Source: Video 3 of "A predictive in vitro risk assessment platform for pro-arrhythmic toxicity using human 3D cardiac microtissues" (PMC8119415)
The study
The authors build scaffold-free spherical microtissues from human iPSC-derived cardiomyocytes plus 5% human cardiac fibroblasts, and record action potentials optically to test how compounds affect cardiac electrical activity.

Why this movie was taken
It shows one microtissue, loaded with the voltage-sensitive dye di-4-ANEPPS and field-stimulated at 0.5 Hz (one pulse every 2 s) at about 35 °C. Left: colour map of the microtissue's optical voltage signal; no colour key is printed. Right: the corresponding voltage trace against time, with an axis from about 4 to 11 s. Mapping was acquired at 979 frames/s. No scale bar; microtissues are roughly 300–400 µm across. Unsure: the file numbering and the supplement's list disagree. The single-tissue layout matches the description of the control recording (DMSO vehicle), whereas the listed Movie S3 has two microtissues in 2 µM E4031, a hERG channel blocker; control is therefore the likelier condition.

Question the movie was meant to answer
How does the membrane voltage signal of the microtissue behave over time and across its area during pacing?

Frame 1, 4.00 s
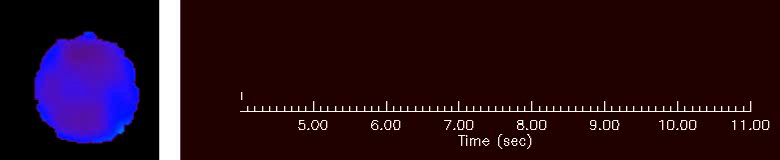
This microtissue is a scaffold-free ball of human iPSC-derived cardiomyocytes with about 5% cardiac fibroblasts, which in such tissues help the myocytes compact and supply matrix. The dye di-4-ANEPPS sits in the plasma membranes and shifts its fluorescence with membrane potential, so each point reports the averaged voltage of many cells near the surface facing the camera. When a field pulse brings the cardiomyocytes to threshold, sodium channels normally drive the upstroke, L-type calcium current holds the plateau, and potassium currents, including hERG-carried IKr, repolarise the cells. Gap junctions let neighbouring cells share current and fire together. Pacing every 2 s tests whether each pulse captures the whole tissue, and how long the cells stay depolarised; hERG block would prolong that phase, although this is more likely the vehicle control.

The cells are probably resting between beats now: the signal is nearly uniform across the tissue, with no steep front separating activated from unactivated cells. A plateau could look equally uniform, and with no colour key and almost no trace drawn yet, only the coming upstroke can settle it. The slight patchiness, including a small distinct spot at one edge, probably reflects baseline noise or uneven dye signal rather than real differences in resting potential.

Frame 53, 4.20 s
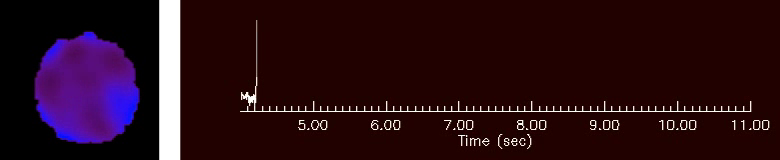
The cardiomyocytes have probably just fired. The voltage trace stays low and noisy for about 0.2 s, then jumps almost vertically to several times the height of that noise. This supports the earlier reading that the tissue was resting rather than on a plateau. A rise this steep fits sodium channels opening together once the pulse brings the cells to threshold, in cells coupled well enough for their upstrokes to line up.

The map does not show that depolarisation yet. The tissue is still near its resting level, even drifting slightly toward the same low end as the trace did, with no activation front crossing it. The map may lag the trace slightly, or the jump may be a brief stimulus artefact; a signal that stays high would confirm an action potential. The interior patches change shape from moment to moment, as noise would, while the more persistent differences along the margin probably reflect weaker or uneven dye signal.

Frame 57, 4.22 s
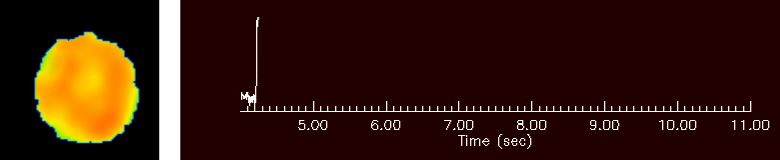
The cardiomyocytes across the visible surface have now depolarised, completing the upstroke of an action potential. The voltage map goes from near resting to near the top of its range everywhere within about 0.02 s, and the trace holds its peak instead of falling straight back. This argues against a brief stimulus artefact and suggests the map simply ran slightly behind the trace.

One flank begins to rise about 0.01 s before the rest, while part of the opposite side is still at its lowest. Activation may therefore start there and spread through gap junctions, or the field pulse may bring that side to threshold first. Crossing 300–400 µm in about 10 ms would need at least 3–4 cm/s, plausible for coupled iPSC-derived cardiomyocytes, but one faint step cannot separate these options or exclude noise.

The lower signal along parts of the margin probably reflects thinner tissue or smoothing at the edge, not weaker depolarisation. Calcium current should now begin to sustain the plateau.

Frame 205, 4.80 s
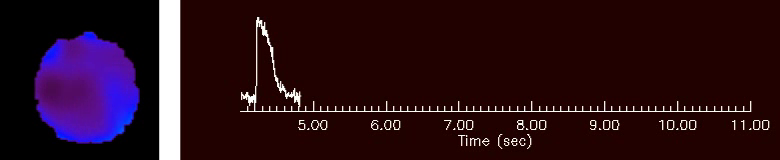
The cardiomyocytes have completed an action potential and returned to rest. After the upstroke the trace slopes down over about 0.2 s, a short plateau probably held by calcium current while potassium currents grow, then falls fastest around 4.4–4.5 s and flattens near baseline by about 4.6–4.7 s. This smooth recovery, with no secondary depolarisation and roughly 0.4 s in all, fits the vehicle control better than strong hERG block, though one beat cannot prove it.

Repolarisation is less uniform than the upstroke. One region near the margin falls first, already lower by 4.32 s and almost at rest by 4.51 s, and reaches half recovery about 40 ms before the centre. The opposite flank stays highest until about 4.60 s. Because the pattern persists through the fall and the early region settles without undershooting, locally shorter action potentials are possible. Contraction shifting the tissue is an equal alternative: in similar microtissues, duration varied by only about 2 ms within one tissue, probably because coupling evens it out (PMC9901774). The low patch at 4.80 s coincides with a noisy dip in the trace and is probably baseline noise.

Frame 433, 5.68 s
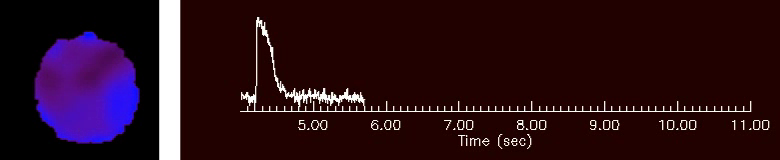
The cardiomyocytes stay at rest through this interval, roughly the second half of the 2 s pacing cycle. The trace runs flat at its pre-beat level for about 0.9 s, with no spontaneous beat, no after-depolarisation above the noise and no visible upward ramp. In other iPSC-derived cardiomyocytes, weak inward-rectifier current (IK1) and pacemaker current often cause slow diastolic drift and spontaneous firing. Here, outward potassium current probably balances inward leak well enough to keep the cells below threshold, although noise or baseline correction could hide a small ramp.

The low patches in the interior shift place and shape without travelling as a wave, which supports noise. The late-repolarising flank, however, tends to read high at rest by a little under a tenth of the action potential height, and so does a small stretch of the opposite margin, beside the region that repolarised first. The flank's raised signal explains much of its apparent lag. It cannot explain the early fall on the other side, where a high resting signal would hide early recovery rather than mimic it. The next pulse, due near 6.2 s, will test whether capture repeats.

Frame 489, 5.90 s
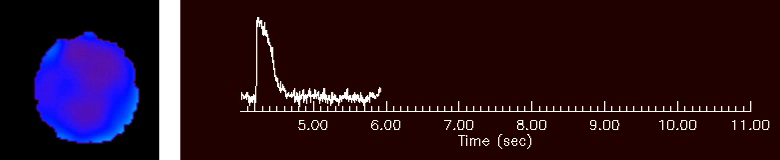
The cardiomyocytes are still at rest, but their signal may be starting to creep upward late in diastole, about 0.3 s before the next pulse is due. The trace stays flat until about 5.8 s, then lifts by roughly a tenth of the action potential height. The map rises too, unevenly, with a partial drop back at 5.83 s. This is far slower than the paced upstroke, so the tissue has not fired.

One possibility is slow diastolic depolarisation, in which pacemaker current, sodium–calcium exchange and weak IK1 let iPSC-derived cardiomyocytes drift toward threshold. However, the rise barely exceeds earlier noise peaks and is strongest along separate stretches of the margin, where a small tissue movement or weak dye signal could distort the reading. Baseline drift therefore remains equally plausible. A continued climb into an upstroke before 6.2 s would suggest spontaneous firing; a fall back would favour noise or drift.

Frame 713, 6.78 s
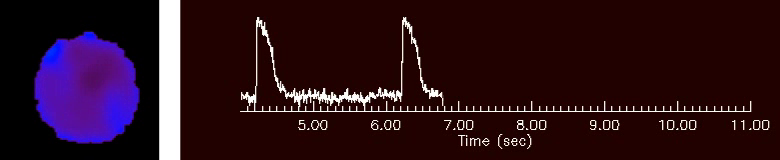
The cardiomyocytes have fired a second action potential and returned to rest. The upstroke comes about 2 s after the first, so the pulse captured the tissue again. The trace nearly repeats the first beat in height, sloping plateau and roughly 0.4 s duration, suggesting that sodium and calcium channels recovered fully and repolarising current was similar. No early after-depolarisation appears, again fitting the vehicle control better than strong hERG block.

The late-diastolic lift did not climb into this upstroke; it levelled off just above baseline, favouring noise or drift over spontaneous firing.

Repolarisation is again uneven, and the region that led in the first beat leads again: it is lower at 6.34 s while most of the tissue remains high, and lowest at 6.48 s. Measured from its own resting level, it reaches half recovery almost 50 ms before the centre, so the raised resting signal of the margin beside it does not explain the lead. A pattern that returns in the same place is unlikely to be noise. However, contraction also repeats with each beat and remains an alternative to locally shorter action potentials. The final low patch again coincides with a brief trace dip, probably noise.

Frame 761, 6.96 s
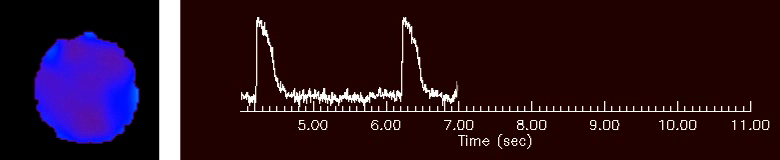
The cardiomyocytes remain near rest, but the signal has begun an unpaced rise that could be a small depolarisation. The trace runs flat, sags slightly around 6.9 s, then ticks up at its end to roughly a fifth of the action potential height, a little above earlier noise peaks. The map agrees only loosely: it is lowest near 6.90 s and rises over the next steps across much of the tissue, but ends just 4% of the action potential height above rest. Because the trace follows a small area near the centre best, its sharp tip probably exaggerates what the tissue as a whole is doing.

No pulse is due until about 8.2 s, so stimulation should not explain this. If real, it could be a delayed after-depolarisation, in which calcium released from the sarcoplasmic reticulum drives inward sodium–calcium exchange current, or the start of a spontaneous beat driven by pacemaker activity. However, much of the rise only undoes the sag before it, and the map lift is no larger than the one at 5.90 s. Noise or movement is more likely; a steep upstroke next would indicate unpaced firing.

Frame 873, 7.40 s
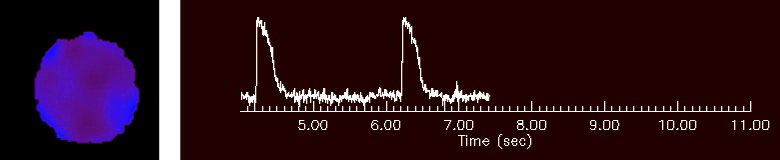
The cardiomyocytes did not fire; they stay at rest, so the rise near 6.96 s was not the start of an unpaced beat. The trace falls back to baseline within less than about 0.1 s and then runs flat to 7.40 s. A delayed after-depolarisation now looks less likely too: in cardiomyocytes these usually swell and decay over a hundred milliseconds or more, as sodium–calcium exchange removes released calcium, whereas this was a narrow spike. Noise or a brief tissue movement fits better, although a very small subthreshold event cannot be excluded.

One flank and a smaller stretch of the opposite margin still read higher than the interior, and they strengthen again at 7.18 and 7.32 s while the trace stays flat. Gap-junction coupling should even out lasting voltage differences over such short distances, so these areas probably reflect weak dye signal or edge effects. The quiet diastole suggests that potassium current is still holding the cells below threshold.

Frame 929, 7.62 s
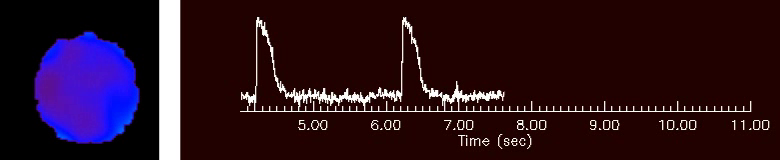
The cardiomyocytes stay at rest for another 0.2 s, with no unpaced beat. The trace runs close to baseline, with at most a slight lift within its noise, so outward potassium current probably still holds the cells below threshold about 0.6 s before the next expected pulse.

The flank that tends to read high rises from 7.47 s, falls back to its usual level near 7.52 s, rises again to a peak near 7.57 s and then weakens. These are separate flickers of a few hundredths of a second, much like those of the interior patches, rather than one sustained rise. A local subthreshold depolarisation is possible: a few pacemaker-like cells could drift upward while resting neighbours drain their current through gap junctions and prevent firing. Such a drift should build smoothly, however, and this signal does not. The trace cannot settle it, because it mainly follows an area near the centre. Weak dye signal, edge effects or slight movement therefore remain the more likely explanation. A similar rise at this flank leading into a beat would favour a local pacemaker.

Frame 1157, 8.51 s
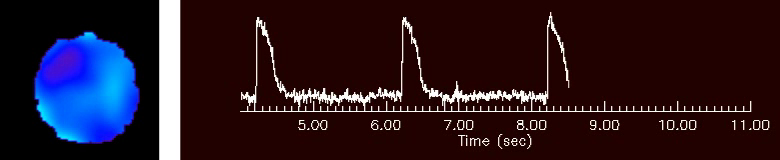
The cardiomyocytes have fired a third action potential and are repolarising. They rest until the pulse near 8.2 s, then depolarise almost vertically, so the pulse has captured again. A brief tissue-wide lift near 7.84 s, about 6% of the action potential height, faded without leading to a beat. The trace peak is slightly taller, but only by about the noise. The fall resembles earlier beats, with the trace near baseline about 0.3 s after the upstroke, giving no sign of progressive prolongation.

The flank that reads high at rest does not climb into this beat, which argues against a local pacemaker.

One region just inside the margin is already lower at 8.36 s and almost at rest by 8.51 s, while the opposite flank remains raised. The same region has led in all three beats, here by about 40 ms at half recovery, so the lead is not noise. Less calcium current or more potassium current there would shorten its action potential. However, contraction also repeats after every upstroke and could distort the dye signal in the same place each time. The late flank's raised resting signal exaggerates its lag.

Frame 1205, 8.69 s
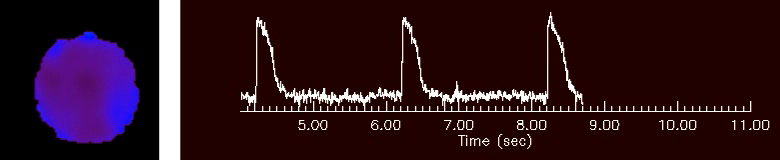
The cardiomyocytes finish repolarising and return to rest, with no early after-depolarisation. The trace falls quickly until about 8.57 s, then tails to baseline by about 8.6 s. That is roughly 0.4 s after the upstroke, as in the earlier beats, so repolarising current has stayed similar across three beats. The slower tail probably reflects the shrinking drive on potassium ions as the membrane nears their equilibrium potential, with IKr and IK1 completing the fall.

The region that fell first changes little from 8.51 to 8.57 s while its neighbours drop to match it. The opposite flank still looks raised at 8.66 s, but by then it is only at its usual resting level, so this does not show cells there staying depolarised longer.

The map and trace end with a brief dip of about 3% of the action potential height, within the noise. Similar dips came about 0.6 s after the first two upstrokes, a little later in the cycle, and none lasted. Averaged over the first tenth of a second after recovery, the tissue does not sit below its resting level, so there is no consistent after-hyperpolarisation from IKr channels that are still closing.

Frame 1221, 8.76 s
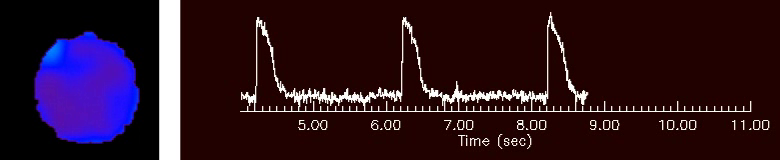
The cardiomyocytes settle at rest after the third beat. The trace recovers from its brief dip and stays at baseline until 8.76 s, and the map loses its low interior patch within about 0.02–0.03 s. Such a quick recovery again fits noise: IKr channels close over hundreds of milliseconds at body temperature (PMC8493834), so an after-hyperpolarisation carried by their outward current should fade more gradually.

The late-repolarising flank rises until about 8.72 s, its raised area shifts along the margin by 8.74 s, and then the opposite margin becomes the highest. The raised signal does not cross the interior, and the trace shows no matching deflection, so neither a conducted wave nor a tissue-wide delayed after-depolarisation fits. Weak, noisy dye signal at the margin is likely. Slight movement as the cells relax mechanically could also raise one edge while lowering the other, although no contraction can be seen directly.

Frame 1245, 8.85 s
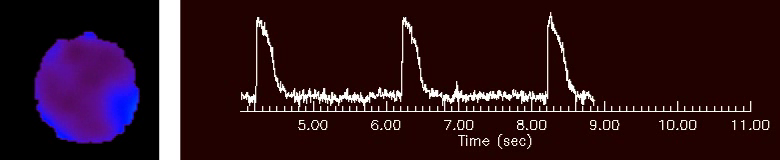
The cardiomyocytes remain at rest about 0.6 s after the third upstroke, with no after-depolarisation or unpaced beat. The trace stays near baseline and ends in a slight dip, while the map drifts lower across much of the interior from about 8.80 s. This sag follows a return to baseline, so it does not look like one continuous after-hyperpolarisation from slowly closing IKr channels; noise still fits better.

The raised signal at the margin opposite the late-repolarising flank fades within about 0.02 s, and the late flank becomes the highest again, staying raised to 8.85 s as the interior falls. This quick swap weakens the idea of smooth mechanical relaxation. In other cardiac tissue, voltage spreads passively over several hundred micrometres, about the width of this microtissue, so well-coupled resting cells should not hold such a sharp local difference. A weak or offset dye signal at that flank is therefore more likely than cells left partly depolarised.

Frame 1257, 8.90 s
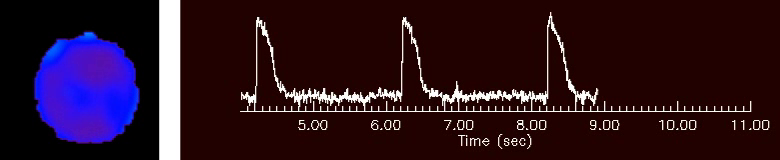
The cardiomyocytes are still below threshold and have not fired, but their signal lifts slightly across most of the visible surface. The trace climbs from its small dip to about a tenth of the action potential height, within the range of earlier noise peaks, and the interior loses its low patches between 8.86 and 8.90 s.

The rise first broadens inward from the late-repolarising flank, but the opposite margin is already strong at 8.89 s, before the centre rises. This does not look like a conducted front, which should also cross faster and bring cells to full depolarisation.

The timing, about 0.7 s after the upstroke, resembles the brief rise near 6.96 s. A small delayed after-depolarisation, driven by sodium–calcium exchange after calcium release, therefore deserves another look. However, slightly larger tissue-wide lifts came much later in the two previous cycles, at 5.90 and 7.84 s, so lifts of this size are not confined to one phase, and this one starts from a sag. Shared noise or slight tissue movement remains likelier; a swell lasting a hundred milliseconds or more would favour the after-depolarisation.

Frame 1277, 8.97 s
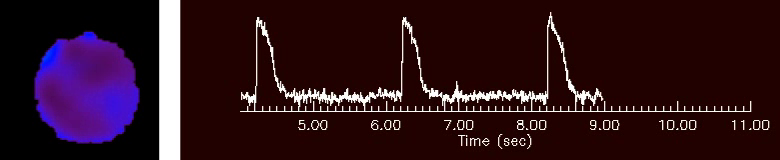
The cardiomyocytes fall back to rest without firing, so the lift at 8.90 s was brief. The trace returns to about baseline by roughly 8.95 s, and the map drops over most of the surface by 8.97 s, when two broad interior areas are lowest. The lift lasted under about 0.1 s and sat between two small sags, so it fails the test set at 8.90 s: noise fits better than a delayed after-depolarisation.

Such an event would also need many cells to release calcium from the sarcoplasmic reticulum nearly together, because resting neighbours would drain current from a few leaky cells through gap junctions. The trace gives no sign of that, though tiny local releases could stay hidden.

One flank remains raised as the interior falls, while the opposite margin peaks near 8.91 s and then fades unevenly. This independent behaviour again suggests weak dye signal at the edges rather than lasting voltage differences between coupled cells.

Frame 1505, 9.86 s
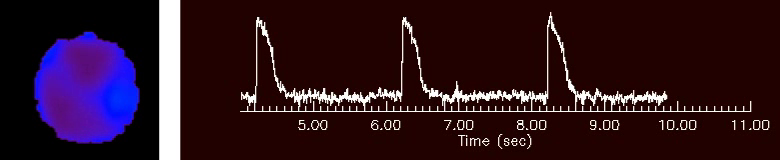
The cardiomyocytes stay at rest through the second half of the third cycle. The trace remains flat within its noise to 9.86 s, with no unpaced beat, after-depolarisation or steady upward ramp. Across three diastoles the tissue has therefore fired only when paced, which suggests that outward potassium current still outweighs pacemaker and leak currents, at least enough to keep the cells below threshold.

The flank that tends to read high falls to the interior level at 9.12 s, is raised at 9.27 and 9.42 s, weakens at 9.57 s, then strengthens again by 9.86 s. The weak moment at 9.57 s comes at about the phase when this flank rose in the previous cycle (7.47–7.58 s), so the fluctuation is not locked to the beat, as a local pacemaker drift probably would be. Its high resting signal is thus an average tendency rather than a constant step, and a weak, noisy dye signal or slight movement fits. The next pulse, due near 10.2 s, will test capture again.

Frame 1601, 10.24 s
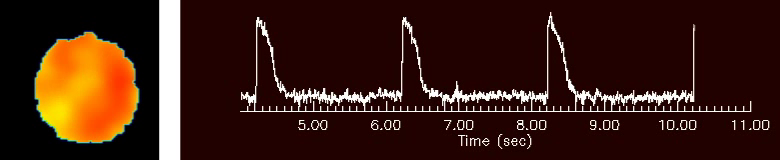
The cardiomyocytes have fired a fourth action potential, about 2 s after the third. Every pulse seen so far has therefore captured the tissue, suggesting that sodium channels recover fully during each diastole. The trace stays flat until about 10.2 s, then jumps almost vertically. A brief lift near 10.07 s, about 7% of the action potential height and strongest at opposite margins, fades within about 0.05 s. With no ramp into the beat, the field pulse, rather than pacemaker drift, most likely brought the cells to threshold.

The upstroke is caught partway at about 10.21 s: the flank opposite the late-repolarising one is already well depolarised while the centre and the late flank are only about halfway, and roughly 0.01 s later the whole surface is up. This map may blend neighbouring moments, so the fractions are rough, but a flank also rose first on this side at 4.21 s. Activation may start there and spread through gap junctions, at 3 cm/s or faster, or the field may bring that flank to threshold first. By 10.24 s the gradient has reversed, with the late flank highest, so it no longer reflects the front; noise or that flank's tendency to read high could produce it.

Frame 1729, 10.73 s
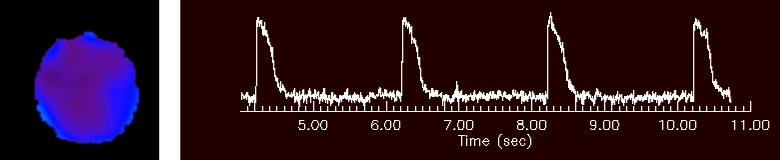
The cardiomyocytes complete their fourth action potential and return to rest. The plateau looks slightly different this time: the trace drops a little, levels into a brief shoulder until about 10.4 s, then falls steeply and tails to near baseline by about 10.6–10.7 s. Calcium current reactivating during the plateau could begin an early after-depolarisation this way. However, averaged over the whole tissue the signal declines smoothly with no second rise, and half recovery comes only about 10 ms later than in the first beat, close to the timing limit. Local noise or contraction-related movement is likelier, and four similar durations argue against progressive prolongation.

The region that repolarised early in the earlier beats leads again. It is well depolarised at 10.24 s, already lower than most neighbours at 10.32 s and almost at rest by 10.49 s, so neither a fixed low signal nor noise explains it. Its return to rest without undershoot suits locally shorter action potentials. However, contraction follows every upstroke, and coupling should even out such differences: passive voltage spread in mouse heart reaches 0.6–1.1 mm (PMC11870084), wider than this tissue. The opposite flank's lag is less certain: at 10.40 s a central patch reads higher, and the flank stands out mainly during the tail, when its weak, noisy signal matters most.

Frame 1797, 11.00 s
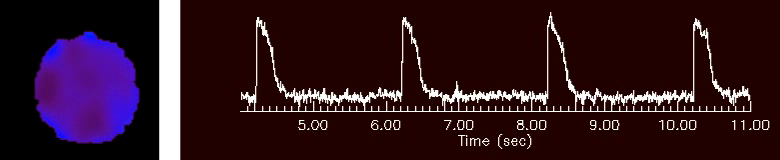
The cardiomyocytes stay at rest as the recording ends, with no unpaced beat. The trace recovers from its dip, lifts briefly to roughly a tenth of the action potential height near 10.9 s, and returns close to baseline by 11.00 s.

This lift again comes about 0.7 s after the upstroke, as near 6.96 and 8.90 s, so a very small delayed after-depolarisation or a beat-locked tissue movement is worth considering. However, lifts as large or larger came at other phases, at 5.90, 7.84 and 10.07 s, and when the cycles are lined up at their upstrokes the average shows no lift beyond chance. Separate stretches of margin also rise strongest while interior low patches reshuffle, without a travelling front. Noise is the better explanation.

Overall, four pulses produced four similar action potentials, and the tissue fired only when paced. This suggests reliable excitation, good coupling and steady repolarisation, consistent with the vehicle control, though the trace alone cannot confirm the condition.

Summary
Cardiomyocytes in this microtissue normally fire when a field pulse opens sodium channels. Calcium current then holds a short plateau, potassium currents restore rest, and gap junctions keep neighbours together. The dye reports only the summed voltage, so these currents are inferred. The trace follows a small area near the centre best; the map shows the rest.

The tissue rested at 4.00 s and fired near 4.2, 6.2, 8.2 and 10.2 s, once per expected pulse. At 4.22 s the whole visible surface depolarised within about 0.02 s, which fits good coupling, although the field may also excite many cells directly. Each action potential reached half recovery after about 0.22 s and was near baseline in roughly 0.4 s, without a clear early after-depolarisation. Repolarisation was less even: in all four beats the same region led the centre by about 25–50 ms at half recovery.

Between beats the cells stayed below threshold. Small lifts, as near 5.90, 7.84, 8.90 and 10.07 s, never became beats and fell at various phases of the cycle. They are probably mostly noise, as are the flickering margin signals.

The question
The movie answers this partly: clearly for time, less so for area. The voltage signal repeats with pacing. It has four steep upstrokes 2.0 s apart, similar heights and durations, and flat diastoles, all visible in the full trace at 11.00 s. Across the area, the tissue depolarises almost together (4.22 s), repolarises unevenly (4.40, 6.40, 8.40 and 10.40 s), then becomes nearly uniform at rest (4.00 and 11.00 s).

The activation path is only glimpsed, because the front crosses in about 0.01 s. One flank, opposite the late-repolarising one, leads at 4.21 and 10.21 s. Without a colour key, map differences cannot be converted to millivolts. The condition is very probably the vehicle control: the paper's companion recording of two tissues under E4031 shows clear early after-depolarisations and recovery taking about 0.8–1.0 s, neither of which occurs here.

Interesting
First, one inner region repolarises early in every beat, and returns to rest without undershoot. That the pattern is real is clear; its cause is not. Its cells may have more potassium or less calcium current, or a different local mix of cells. However, similar microtissues varied by only about 2 ms within one tissue (PMC9901774), so contraction repeating with each beat is a serious alternative. Ratiometric imaging with contraction blocked, then ion-channel staining of the same tissue, would test it.

Second, no unpaced beat appears in about 7 s, although iPSC-derived cardiomyocytes often beat spontaneously. Most tissues in a companion unpaced recording were also quiet: one of four fired, once in 8 s, after a slow ramp of about 1 s. The cause here is unknown: stronger IK1, suppression by pacing, or an intrinsic rate slower than 0.5 Hz are all possible. Stopping the pacing, then blocking IK1 with low-dose barium, would separate these.

Third, activation may have a preferred starting side, seen in two of four upstrokes. The lead is only about 0.01 s, so confidence is low. It could mark cells with a lower threshold or simply the side favoured by the field. Reversing the field polarity while recording every camera frame would test this.

